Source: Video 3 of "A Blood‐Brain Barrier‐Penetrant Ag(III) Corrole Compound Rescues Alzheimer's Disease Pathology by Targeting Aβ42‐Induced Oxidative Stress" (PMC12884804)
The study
The authors made a silver(III) corrole carrying a morpholino group, (Mor-Cor)Ag(III), and test it against amyloid-β (Aβ42) oligomers in rat neuron-astrocyte cultures and in mice, alongside the same type of corrole without morpholino, (Cor)Ag(III).

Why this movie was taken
It is one of four calcium recordings: control, Aβ42, Aβ42 + (Mor-Cor)Ag(III), and Aβ42 + (Cor)Ag(III). This one should be Aβ42 + (Mor-Cor)Ag(III) (2 µM). Living primary cortical cultures from newborn Sprague-Dawley rats, containing neurons and astrocytes, were loaded with the calcium dye Fluo-4, whose fluorescence rises with calcium. Single panel, shown in false colour from dark purple to bright yellow; the colour scale is not explained, but yellow is presumably brighter. Widefield fluorescence, 33 frames per second for about 2 min; the clock appears to be min:s. Scale bar 100 µm.

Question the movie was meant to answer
How often, and in which cells, does calcium signal change over about two minutes under this treatment?

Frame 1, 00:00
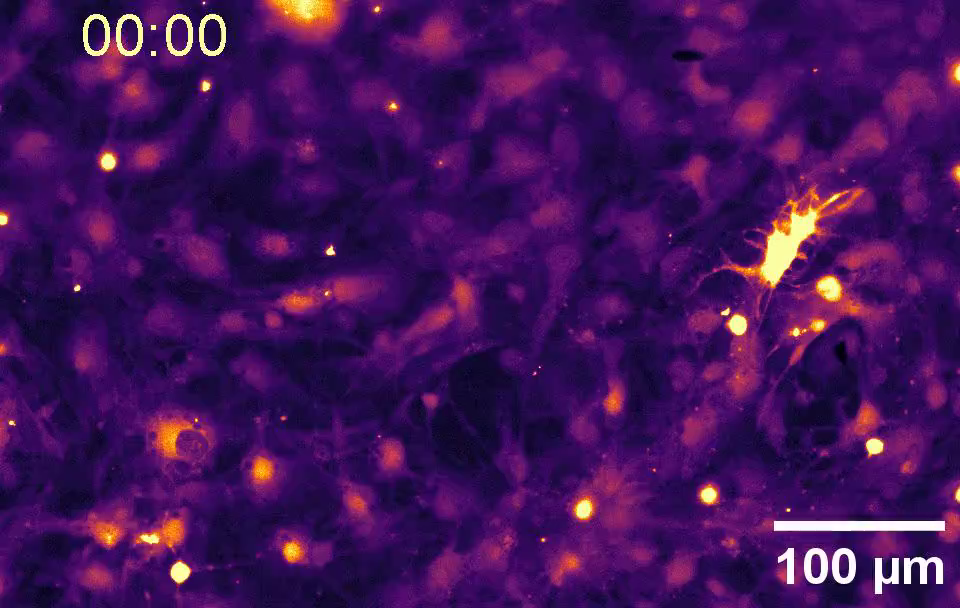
This culture joins two cell types that use calcium differently. In neurons, action potentials and glutamate receptors admit calcium in fast transients, often synchronised across a network. Astrocytes typically release it from the endoplasmic reticulum through IP3 receptors, giving rises that last seconds and can spread between neighbours. Pumps and exchangers then restore a low resting level. In other studies, Aβ42 oligomers disturb this balance, through receptors, membrane leak and oxidative stress, causing hyperactivity or sustained overload. The recording asks what signalling remains when (Mor-Cor)Ag(III) is presumably present with Aβ42.

At the start, most cells appear to sit near a low baseline, with weak Fluo-4 signal in broad, overlapping somata that are probably largely astrocytes, with some neurons among them. A few stand out: a branched cell with saturated soma and processes may be highly calcium-loaded, while small, round, intense bodies could be compact neurons or rounded, dying cells. One bright cell in the close-up abuts a rounded, vacuole-like structure, possibly a sign of stress. Because Fluo-4 is not ratiometric, dye loading and cell thickness also set brightness, so one frame cannot separate active cells from persistently bright ones; that requires changes over time.

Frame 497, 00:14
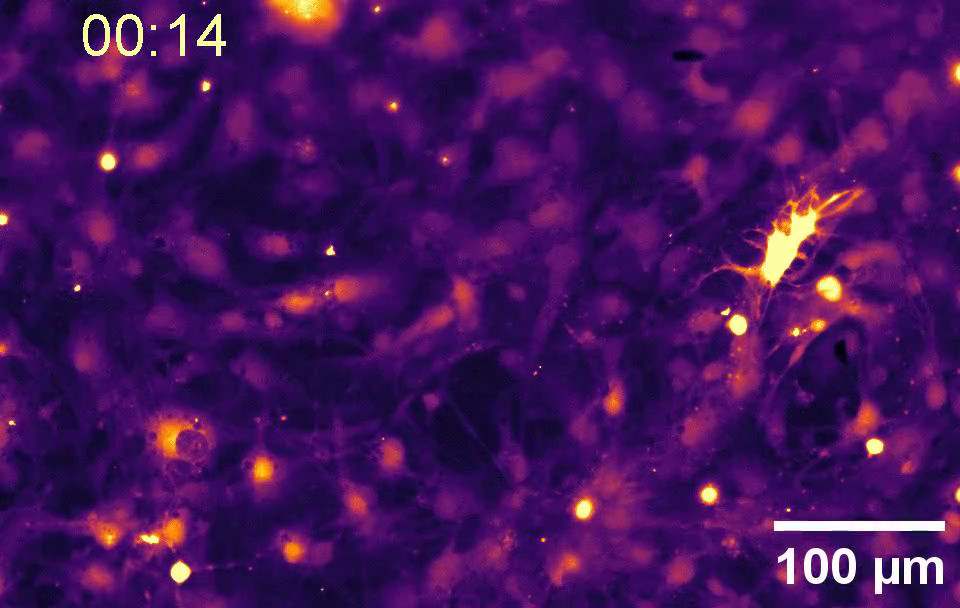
Calcium is signalling here in small, local compartments rather than in network-wide bursts. The clearest activity is in a long thin process beside the saturated branched cell. Its lower stretch brightens at about 00:02 and fades; a second rise then starts higher up, peaks there between 00:09 and 00:10, and reaches the lower stretch by about 00:12. Calcium therefore spreads along the process at roughly 20 µm/s, far too slowly for a travelling action potential, which fits a regenerative wave in an astrocyte-type process. Its source is open: in hippocampal astrocytes, removing external calcium abolished nearly all local process events [PMC5501536], so entry is as plausible as IP3-driven release. No connected soma flashes, and the process still clears its calcium between events. By 00:14 a separate bulb-ended process above the branched cell also flashes for about 2 s.

A soma in the elongated pair left of centre brightens gradually through 00:14, suggesting a slower rise. The branched cell and the most intense round bodies stay saturated, so fluctuations there would be hidden. A slightly less intense round soma near the lower-left cluster does fluctuate, dimming by about a fifth and partly recovering within seconds, so not every bright body is static.

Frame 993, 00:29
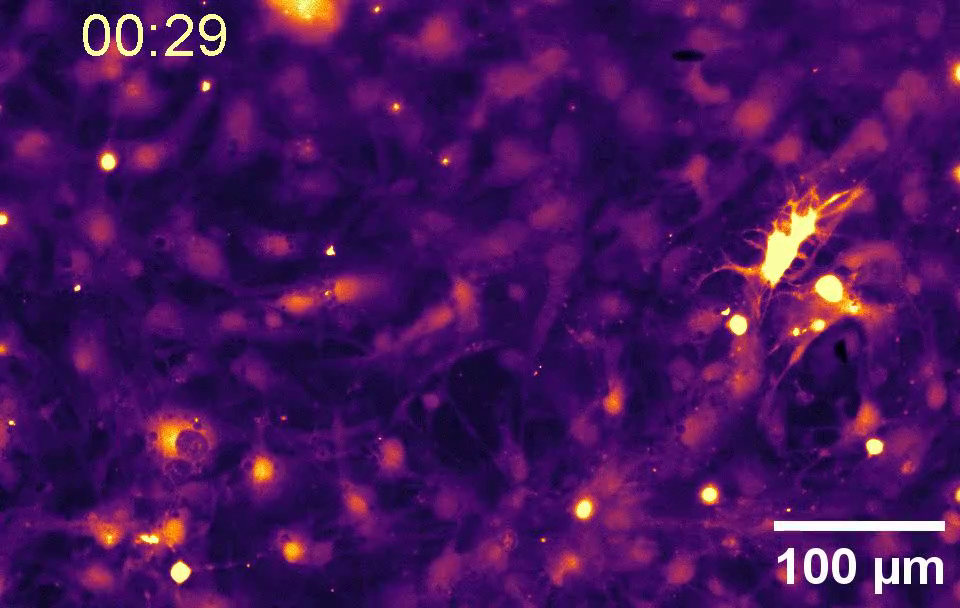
A compact, round cell beside the saturated branched cell now undergoes a slow, strong calcium rise. Its Fluo-4 signal changes little until about 00:19, climbs from roughly 00:22 and fills the soma to saturation by 00:27. By 00:29 the tissue just beside it is brighter too, probably its own process or a contacting cell. A climb over several seconds without recovery fits store release, perhaps sustained by calcium entry, better than a single action-potential transient. It could be an astrocyte-type rise or the start of calcium overload in a stressed cell; whether it recovers will help tell them apart. Its apparent enlargement probably reflects spreading saturation, so it need not mean swelling.

The long thin process that carried the earlier waves stays quiet, but a short process just beneath the branched cell brightens near 00:16 and again near 00:27, another case of repeated local signalling and clearance. The elongated pair left of centre continues its gradual rise, reaching roughly 30% above its starting signal, so slow calcium changes also occur without a sharp onset. Most other somata stay near baseline. Signalling therefore remains sparse, with no sign of a synchronised network event or a wave across the astrocytes.

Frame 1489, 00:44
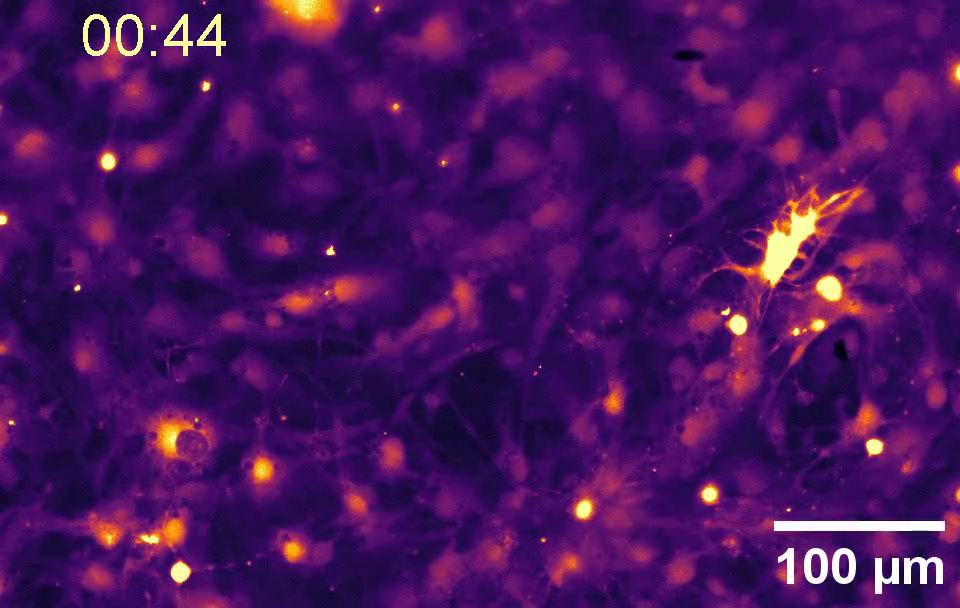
The round cell beside the branched cell reaches its calcium peak and begins to recover. Its soma still looks saturated at 00:44, but its unsaturated margin peaks at about 00:31 and then falls steadily, and the saturated area shrinks by about a third by 00:44. The adjoining tissue follows the same course, peaking together with the soma at about 00:31 and dimming continuously, so it is probably part of the same cell or closely coupled to it. Calcium is being pumped out or back into stores in both, and the centre of the soma only appears to hold because saturation hides its decline. This argues against irreversible overload and favours a slow, astrocyte-type transient, although a stressed cell could also recover this way.

A small soma below the branched cell flashes at 00:31, rising in under 1 s and halving about 2.5 s later. Its quick onset is more neuron-like than the round cell's slow rise, though it does not settle cell type. At 00:44 the bulb-ended process above the branched cell lights up again, so it signals repeatedly. Most other somata keep their earlier levels and no synchronised burst appears.

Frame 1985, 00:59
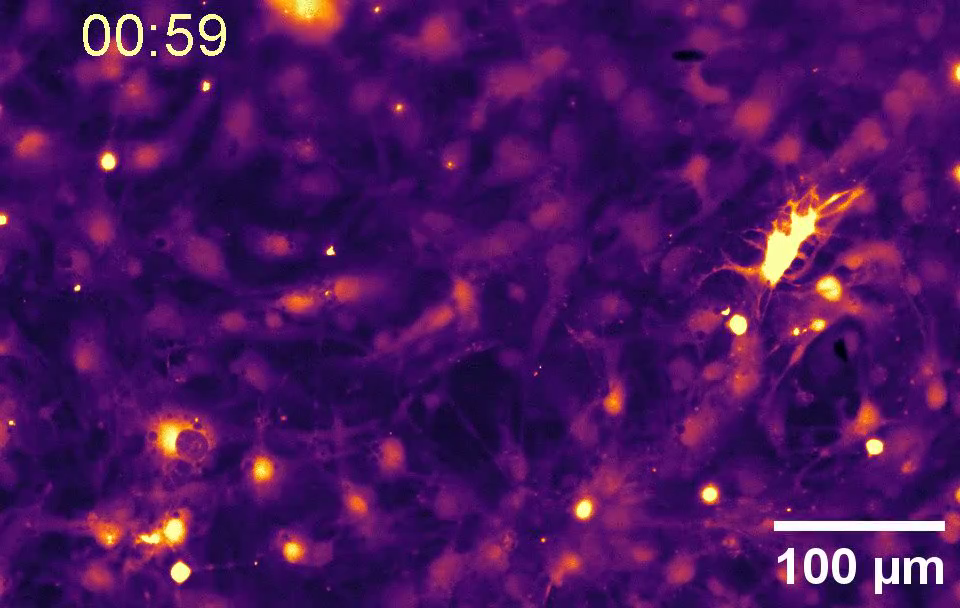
The round cell beside the branched cell completes its recovery, so its first calcium rise was a reversible transient. Its margin and the adjoining tissue are back at or below their starting signal by 00:59, and the soma itself, saturated at 00:44, dims from about 00:49 and is no longer uniformly saturated. Measured at the unsaturated margin, the event stayed above half its height for about 15 s. That shape fits prolonged store release or calcium entry, gradually overtaken by pumps and exchangers. Dye leaking from a damaged cell could also cause dimming, so recovery is not proof of health.

Meanwhile, a soma in the lower-left cluster starts its own rise, brightening over several seconds around 00:49 to 00:54 and staying high at 00:59. A thin process beside it brightens at the same time, peaking near 00:53, and probably belongs to it. The cluster is far from the round cell and no wave links them, so the two events are probably independent. Near the branched cell, the bulb-ended process flashes again at 00:45 and 00:54, and small structures below the cell brighten near 00:47 and 00:49, each recovering within seconds. Most other somata hold steady: signalling remains sparse and unsynchronised.

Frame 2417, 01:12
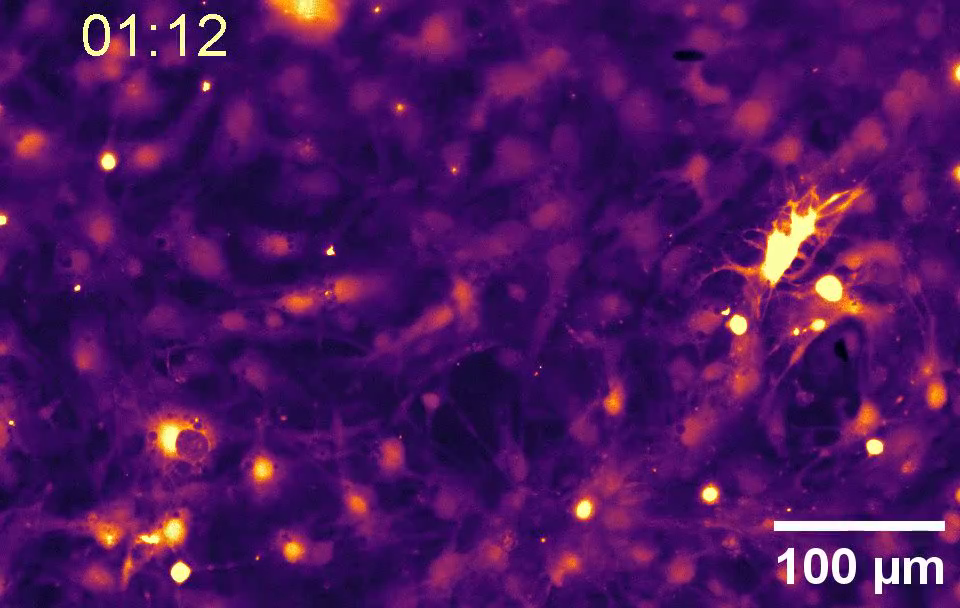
The round cell beside the branched cell is now raising its calcium a second time, so its signal looks like a slow oscillation. Its Fluo-4 signal stays low until about 01:03, climbs from 01:05, fills most of the soma by 01:08 and is still spreading at 01:12, roughly 40 to 45 s after the first rise. Dye leakage from a damaged cell now seems an unlikely cause of the dimming, because leaked dye would not return. Repeated IP3-driven release with store refilling is probable, though recurrent calcium entry in a stressed cell is also possible. The adjoining tissue brightens again alongside the soma, supporting a shared process or coupled contact.

An oval soma near the right edge also rises gradually, slowly at first and faster from about 01:00. The lower stretch of the long thin process, which runs up to this soma, brightens near 01:08, so the two may belong to one cell. By 01:12 a thin process lights up below the lower-left cluster, and the recently active soma there is slightly dimmer. Most other cells hold steady, without a connecting wave or network-wide burst.

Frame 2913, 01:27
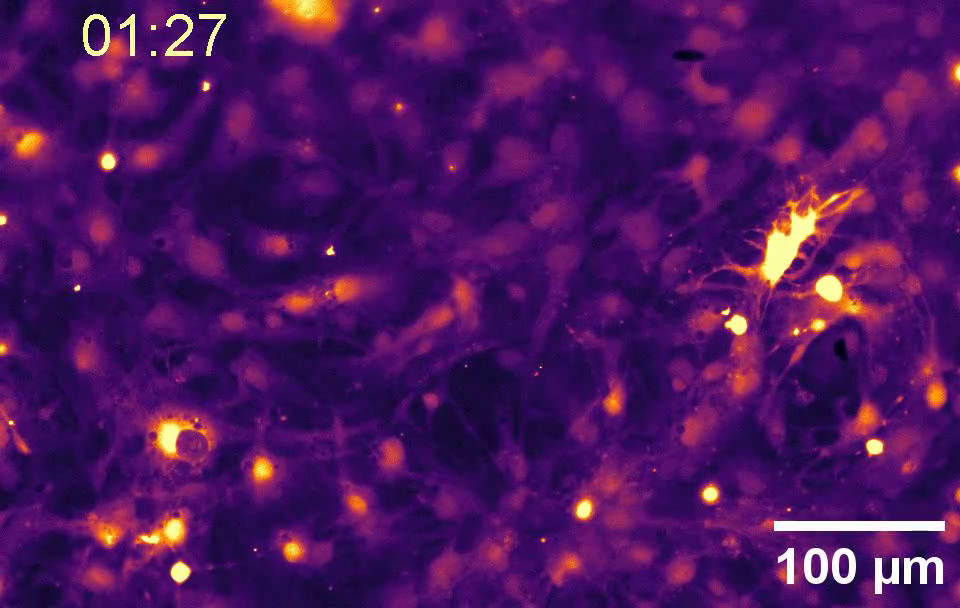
The round cell beside the branched cell reaches its second calcium peak and starts to recover, while the rise travels out along one of its processes. The soma still looks saturated at 01:27, but its unsaturated margin and the adjoining tissue peak at about 01:19 and are falling by then. The process running past the lower end of the branched cell peaks near the soma at about 01:18 and at its far end, roughly 60 µm away, at about 01:27; its outer part fills at several micrometres per second. The near part dims while the far end is still rising, so calcium release or entry is regenerated along the process and cleared behind the front. This process probably belongs to the round cell.

Brief events elsewhere also recover. A small soma below the branched cell rises sharply, within about half a second, by 01:20 and fades over the next few seconds. The long thin process lights up again from about 01:19, and the rise moves down it at about 20 µm/s before fading. The bulb-ended process flashes at 01:20 too, but this close timing could be chance. The process under the lower-left cluster returns toward baseline. By 01:27 a process at the left edge and a soma at upper left have risen. There is no network burst.

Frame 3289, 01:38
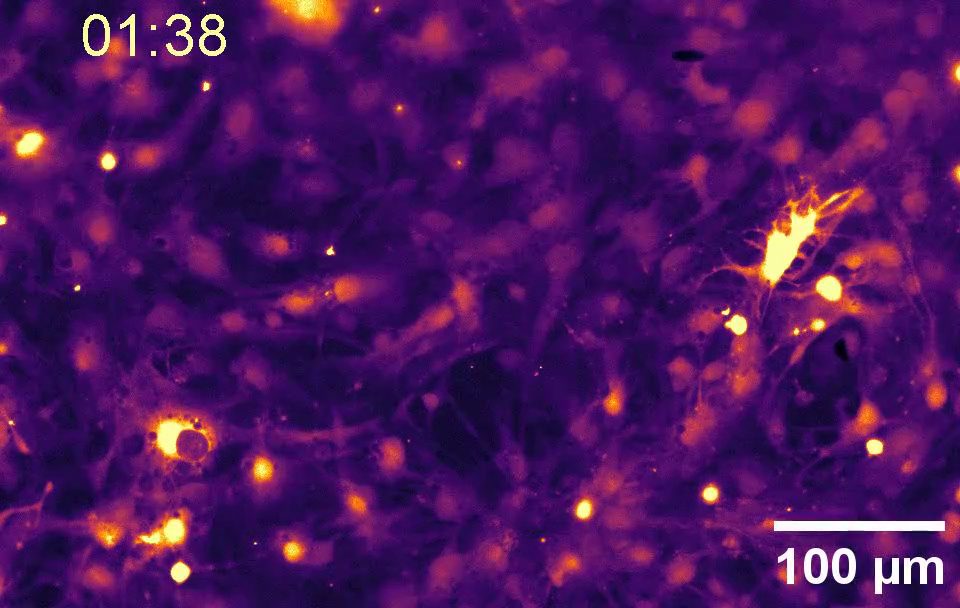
The upper-left soma completes the fast part of its calcium rise and starts to recover. Its Fluo-4 signal, already climbing at 01:27, saturates the soma by 01:31, then the bright area shrinks gradually through 01:38. A rise over a few seconds with slower decline fits store release opposed by pumps, probably astrocyte-type, though calcium entry into a neuron remains possible. At the peak, faint extensions radiating from the soma brighten with it and are probably its own processes, while the wider glow may be out-of-focus light; neither shows neighbours being recruited.

Fine processes signal separately: one below that soma lights briefly at 01:29, and another nearer the left edge appears at 01:31 and fades by about 01:36. A bulb-ended process at lower left also rises by 01:31 and persists, dimmer, at 01:38. Two small structures below the branched cell brighten within about a second of each other near 01:37 to 01:38.

The oval soma near the right edge is now dimmer, so its earlier rise is reversing. The round cell beside the branched cell is recovering too: the centre of its soma stays saturated, but its margin and the adjoining tissue keep dimming, much as after the first rise. Its slow oscillation therefore continues. No network burst appears.

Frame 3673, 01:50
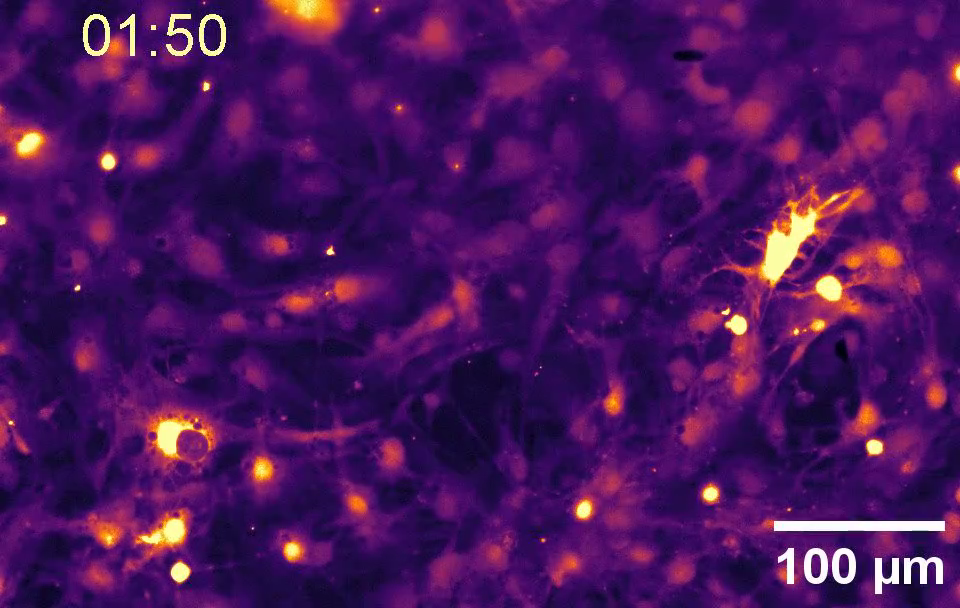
The cell that abuts the vacuole-like structure raises its calcium throughout its territory, including a long process. Its perinuclear rim and the broad, faint sheet around it brighten to a peak near 01:44, and the process beside it brightens over the same seconds, from about 01:39 near the middle and 01:43 toward its outer end, peaking at 01:44 to 01:46. The soma centre is saturated and hides the change, but its saturated area grows and then begins to shrink. The process therefore probably belongs to this cell, whose broad, flat extent is astrocyte-like. By 01:50 the process is dimmer. Store release is likely, though entry could contribute. The soma in the lower-left cluster next to it makes a second, stronger rise in the same period, peaking near 01:43 with its processes, so the two neighbours could be coupled or share a trigger.

A small soma below the branched cell brightens by 01:41 and largely fades over the next few seconds. It is the one active near 01:20, so it repeats and recovers between events.

The round cell's margin reaches a low near 01:44 and then climbs again by 01:50, starting a third rise. The elongated soma beside it rises over the same seconds, which contact or coupling could explain, but no spread is visible. The bulb-ended process at lower left is back to baseline.

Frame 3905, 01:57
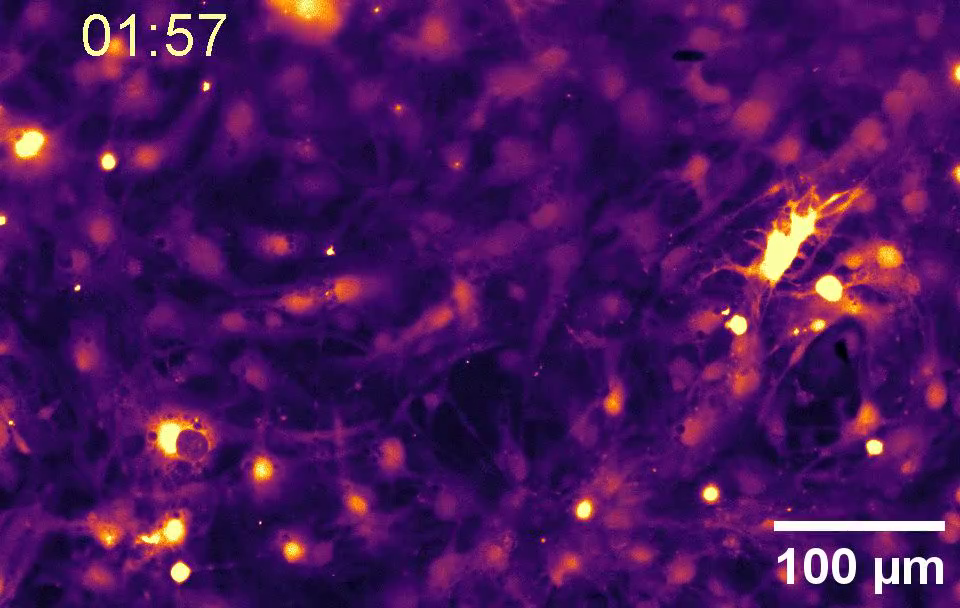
The elongated soma beside the round cell makes the strongest rise of these seconds: its calcium climbs steadily from 01:50 to 01:57, while the round cell next to it completes its third rise, peaking near 01:55. The two are in contact and rise together, so gap-junction coupling or a shared signal could link them, although the elongated soma did not follow the round cell's first two rises.

The upper-left soma also raises its calcium a second time before it has fully recovered from the first. Its Fluo-4 signal stays at a low, partly recovered level until about 01:53, then climbs and is high again by 01:57, roughly 25 s after its first peak. Re-release from IP3-sensitive stores that have partly refilled would explain this slow repeat, though recurrent calcium entry remains possible.

The long process beside the vacuole-associated cell fades to near baseline by 01:57, within about 10 s of its peak, and the cell's own rim dims with it. A thin process near the branched cell's upper end lights up from about 01:54, and processes in the lower-left corner have risen by 01:57.

Over nearly two minutes, a minority of cells and processes signal, some repeatedly, without a network burst. Whether this reflects protection by (Mor-Cor)Ag(III) needs the companion recordings.

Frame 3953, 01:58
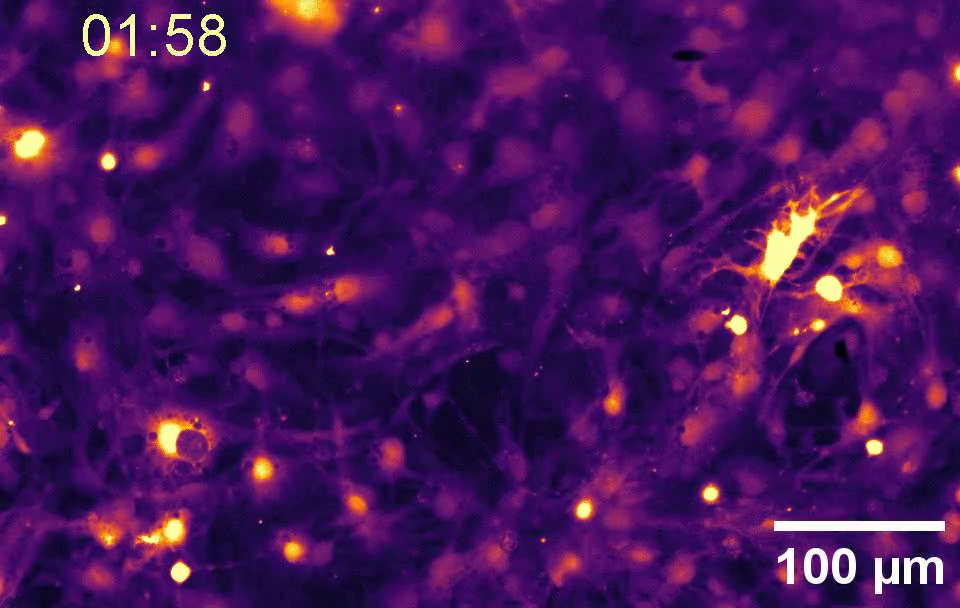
No new calcium event visibly begins in this last stretch of a little over a second, as expected for a culture whose somatic rises and recoveries have mostly taken several seconds. The upper-left soma is still climbing through its second rise and the elongated soma beside the round cell is still brightening, so the movie ends before showing whether either recovers. The round cell is at the top of its third rise; its calcium probably remains high because release or entry still keeps pace with clearance, as it did for a few seconds at its earlier peaks.

The other somata hold their levels, with no abrupt, shared rise that would suggest a synchronised neuronal burst; small or brief action-potential signals could still be missed. The recording therefore ends with sparse, mostly slow and mostly independent activity. Cell types remain inferred from shape and timing, and this movie alone cannot show whether (Mor-Cor)Ag(III) normalised the signalling.

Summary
Neurons and astrocytes share this culture. Neurons mainly admit calcium through channels and receptors in fast transients, while astrocytes raise it over seconds from stores and by entry; pumps then clear it. Here a minority of cells signalled, mostly slowly and locally. The round cell beside the branched cell oscillated: its calcium peaked near 00:31, 01:19 and 01:55 and fell between, with full recovery by about 01:01 and a partial one near 01:44. Its second rise travelled out along a process. A long thin process nearby carried waves at about 20 µm/s near 00:10 and 01:20, and a bulb-ended process flashed at least six times. A lower-left soma rose near 00:50 and again near 01:40, together with the neighbouring vacuole-associated cell and its long process, which peaked at 01:44 to 01:46. The upper-left soma peaked near 01:32 and rose again from 01:54. No network burst or culture-wide wave appeared.

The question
The movie answers this partly. Most somata show no clear event. The clearest active somata rise once to four times in two minutes, and thin processes up to about six times. Slow rises dominate and suggest astrocytes, but a few small somata rise within about 1 to 2 s and may be neurons; no marker confirms either. Saturation hides changes in the brightest cells. The companion recordings give context: the Aβ42 culture shows eight abrupt, field-wide calcium bursts, each rising within about half a second, while this culture and the control show none. By one simple count, tissue with a clear transient covered about 2% of the field in the control, 7 to 9% here and over 30% in both the Aβ42 and (Cor)Ag(III) recordings. This agrees with the authors' caption of fewer calcium events under (Mor-Cor)Ag(III), and this file is the one left for that treatment once the other three are matched. With one field per condition, different cell densities and unknown display scaling, it does not prove protection.

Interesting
1. The vacuole-associated cell loads calcium slowly, then clears some of it. Its soma brightens steadily from 00:00 to saturation, its rim peaks near 01:44 and then falls, so this is not simple irreversible overload. Confidence: high for the course, low for what the vacuoles mean. Test with a ratiometric dye, lysosome and endoplasmic reticulum markers, and a death stain.

2. The upper-left soma ramps before its fast rise: its signal nearly doubles between 00:00 and 01:24, far more than the small drift of the background, then jumps by 01:31. Slow entry or leak could prime IP3 receptors; in other work Aβ oligomers gave astrocytes a low-level calcium trickle [PMC4995397]. Confidence: high for the ramp, low for the mechanism. Test with external calcium removal and IP3-receptor or store-operated-channel block.

3. Process waves move at about 20 µm/s in the thin process and more slowly in the outer part of the round cell's process. In hippocampal astrocytes most process events need external calcium [PMC5501536], so the two may differ in source. Confidence: moderate for the speeds, low for the cause. Test with calcium-free medium, TRPA1 block, SERCA inhibition and cell-type markers.

